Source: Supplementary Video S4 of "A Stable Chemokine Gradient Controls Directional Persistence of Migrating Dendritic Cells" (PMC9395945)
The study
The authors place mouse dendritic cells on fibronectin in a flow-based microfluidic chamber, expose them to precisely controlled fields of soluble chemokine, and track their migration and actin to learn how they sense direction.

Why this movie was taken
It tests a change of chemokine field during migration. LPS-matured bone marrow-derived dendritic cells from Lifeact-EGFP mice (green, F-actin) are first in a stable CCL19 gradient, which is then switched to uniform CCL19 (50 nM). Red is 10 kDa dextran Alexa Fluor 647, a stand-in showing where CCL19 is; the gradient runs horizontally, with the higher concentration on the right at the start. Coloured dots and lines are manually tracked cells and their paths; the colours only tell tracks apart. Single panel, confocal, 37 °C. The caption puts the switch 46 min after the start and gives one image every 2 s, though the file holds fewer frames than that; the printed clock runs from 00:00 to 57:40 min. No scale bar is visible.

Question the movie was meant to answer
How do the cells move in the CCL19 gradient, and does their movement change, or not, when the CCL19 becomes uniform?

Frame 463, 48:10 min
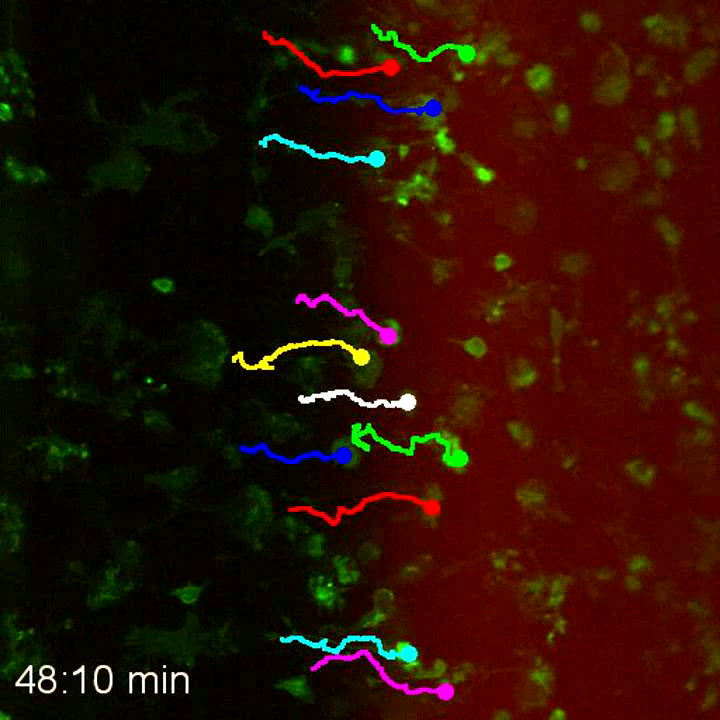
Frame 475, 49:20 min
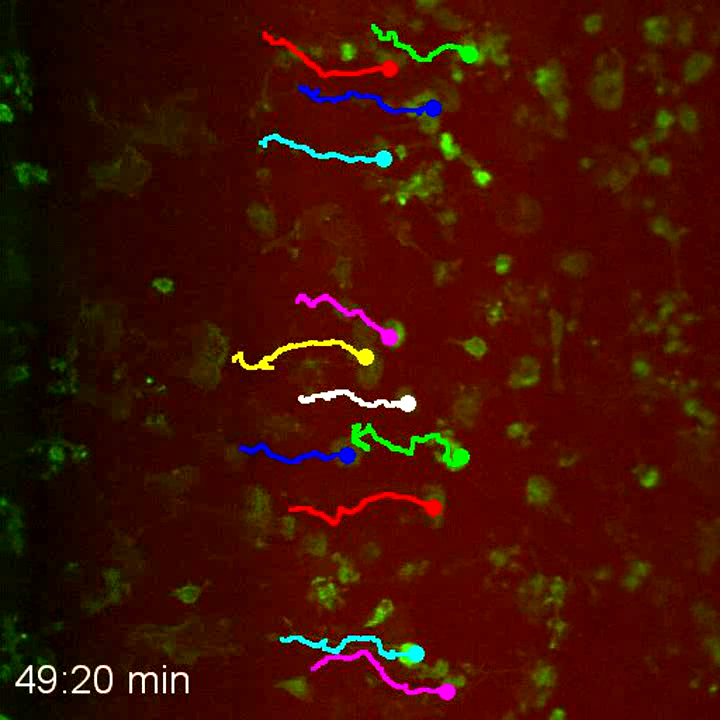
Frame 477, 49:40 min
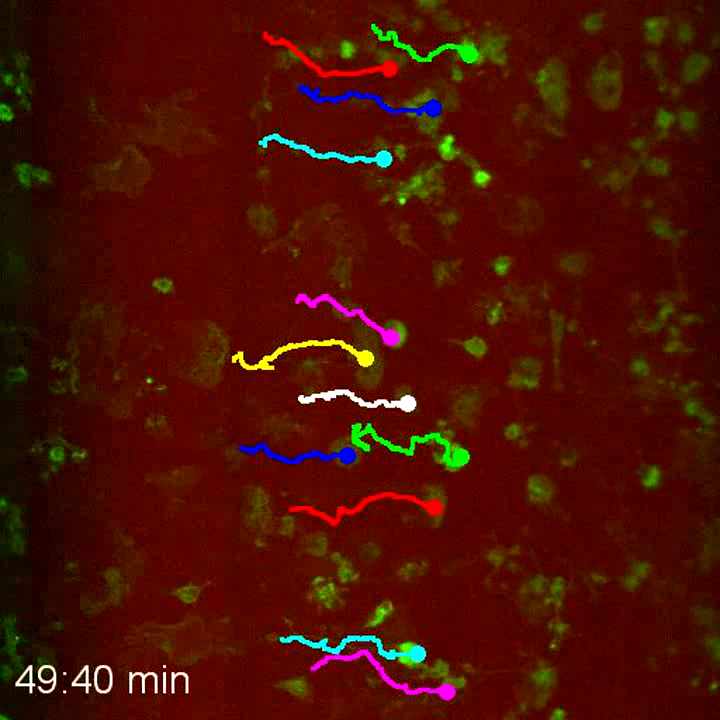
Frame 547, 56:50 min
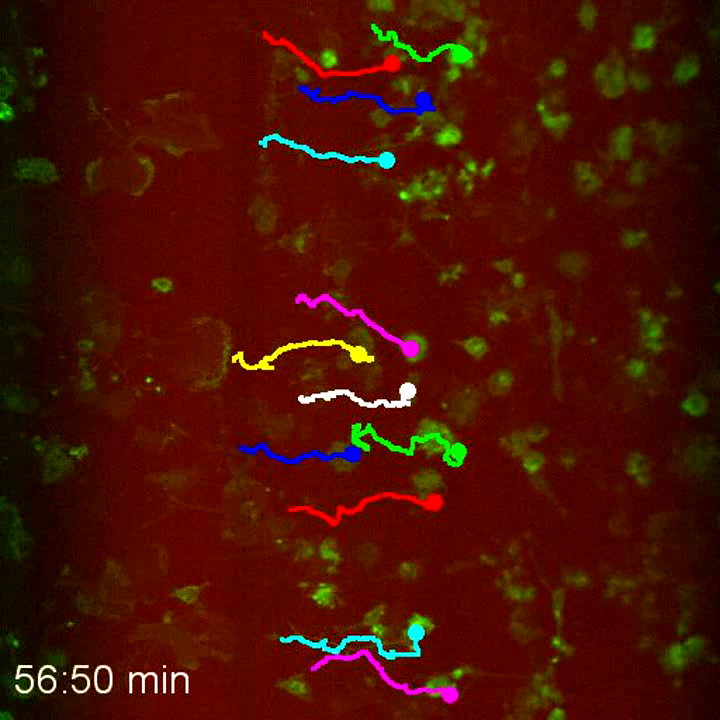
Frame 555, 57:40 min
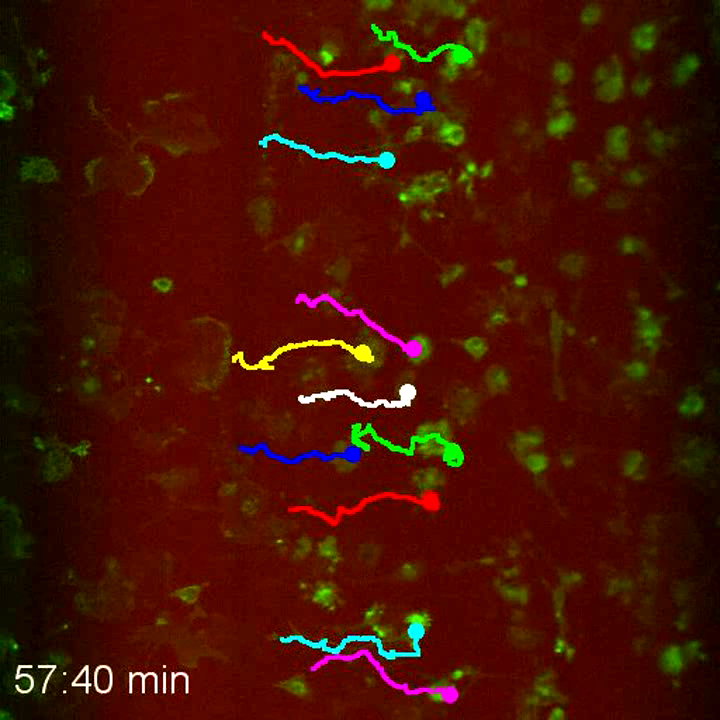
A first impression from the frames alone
Shared direction collapses within minutes of the gradient levelling, while protrusion continues. Seen: about 48 min of sustained up-gradient advance gives way to near-zero group advance by about 51 min. Cells stall, sidestep, loop or back up, but Lifeact-rich edges keep remodelling. Cells already near the plateau, whose dextran hardly changed at the switch, also stop advancing. Inference: front choice needs a CCL19 difference that is continually read, and polarity memory lasts only minutes in most cells. Saturation or desensitization fits poorly with the stall of the plateau-edge cells, but is not excluded.

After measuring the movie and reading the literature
Immune cells stop when chemical gradient flattens
Twelve dendritic cells that had crept towards a chemical attractant for about 48 minutes all lost speed in that direction once the attractant was made even everywhere, and ten of them nearly stopped advancing, as the source paper already reports.

Untested first: this movie has no mock flow change and no gradient restored after uniform CCL19, so it shows an arrest but not its cause. I also withdraw an error. Table S1, seen as a picture, shows total flow falling from 150 to 70 µl/min at the switch; I had called it nearly unchanged.

Mature dendritic cells crawl up a CCL19 gradient on fibronectin until it is replaced by uniform CCL19. The first reader saw shared advance collapse while edges kept moving. That is real. Advance falls in 12 of 12 tracked cells, and the number moving up faster than 0.5 px/min goes from 12 to 2. The group change, -2.7 px/min, lies far outside placebo changes of -0.7 to +0.9. Drift is too small to explain it.

It is not only lost direction. Path speed falls in 11 of 12 cells and edge remodelling dips before partly returning. Nor is it uniform: one cell slowed nearly six minutes before the switch, and one kept going at three quarters of its rate.

Loss of the CCL19 difference across the cell is the best account, at about 0.7. Removing CCL19 also stops cells. Flipping the gradient makes cells reverse and travel on, 8 of 8 that I could link. Cells on a plateau under steady flow do not advance either. But the removal movie has the same flow drop as this one, so it speaks against high CCL19 and not against flow. Cells that lost a steeper slope did not slow more, which gives the account no extra support. Desensitization is not excluded: re-polarization in Fig. 5C follows buffer, not uniform 50 nM.

The plateau-edge argument is weak. Only three of 12 cells were above 72 of about 82 dextran units, one of them already slow, and advance at that level was low before the switch.

None of this is new. The source paper states and plots it in its Results and Fig. 4C, with the same spatial-sensing reading. What remains is timing. Here dextran rises at 48:10-49:40, not 45 or 46 min, and the group bends 1.0-1.9 min after the rise begins, against a stated 20 s. Video 6 also shows overrun of minutes, but Video 3 bends at about half a minute or less and the limits here nearly reach zero. Twelve coarse manual tracks are too few to build a claim on. The finding is sound, and already reported.

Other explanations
1. Flow change, 0.12 as main cause (raised). For: 150 to 70 µl/min in both the uniform switch and removal (Figs 4B, 4C), so Video 3 does not control for it; Fig. 5C re-polarization also comes with flow restored. Against: steady-flow plateau cells do not advance; Video 6 cells reverse after inlet changes, but its flow rates are not in Table S1. It may well contribute to the speed drop.
2. CCR7 saturation or desensitization, 0.12. For: most cells rise to full level; the 1-2 min delay would suit it. Against: removal also stops cells; advance is 2.9-3.0 px/min at 50-72 dextran units (33 track windows); step size does not predict the fall (r=+0.37, n=12). Not excluded.
3. Plateau-edge cells stopping anyway: 0.4 for those cells only. For: above 72 units advance was already 0.96 px/min (6 windows) and one of three such cells was slow. Against: 65-72 unit windows advance at 3.0. Cannot explain the cells lower on the slope.
4. Tracking, drift or focus, 0.03: x shift small, placebo changes much smaller. Unblinded manual tracking is a limit.

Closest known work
PMC9395945 (source, opened) is nearest: same movie, finding and spatial-sensing reading. What is left: a measured group delay of 1.0-1.9 min rather than 20 s, and the two exceptions in 12 cells.
PMC10553818 (opened, selected passages): HL-60 cells switched from local to global optogenetic PI3K; stimulation history matters. Different cell and input.
PMC5991685 (opened, selected passages): mouse DCs in CCL19 gradients in 2D and 3D; no switch to uniform in passages seen.
PMC5098208 (opened, selected passages): DCs show chemokinesis on a uniform CCL21 patch and directed movement in gradients; no sudden levelling in passages seen.
PMC8033042: search result only, not opened. PMC4747767 (directional memory): could not be opened, title only.

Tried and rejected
First tracker found no dots; fixed in a check. My earlier flow argument (150 to 140 µl/min) was a misreading and is withdrawn. Group stall before the dextran rise: rejected, 12 of 12 cells advance in frames 441-463. Step size or lost slope predicting the fall: neither does. Reversed dextran slope after the switch: near flat, -5 to +2 units. Different delay in Videos 3 and 4: intervals overlap. The a check Video 3 set may contain up to four false green objects, so I rely on the nine clean tracks of a check. A dextran oscillation of about 3 min was not pursued.

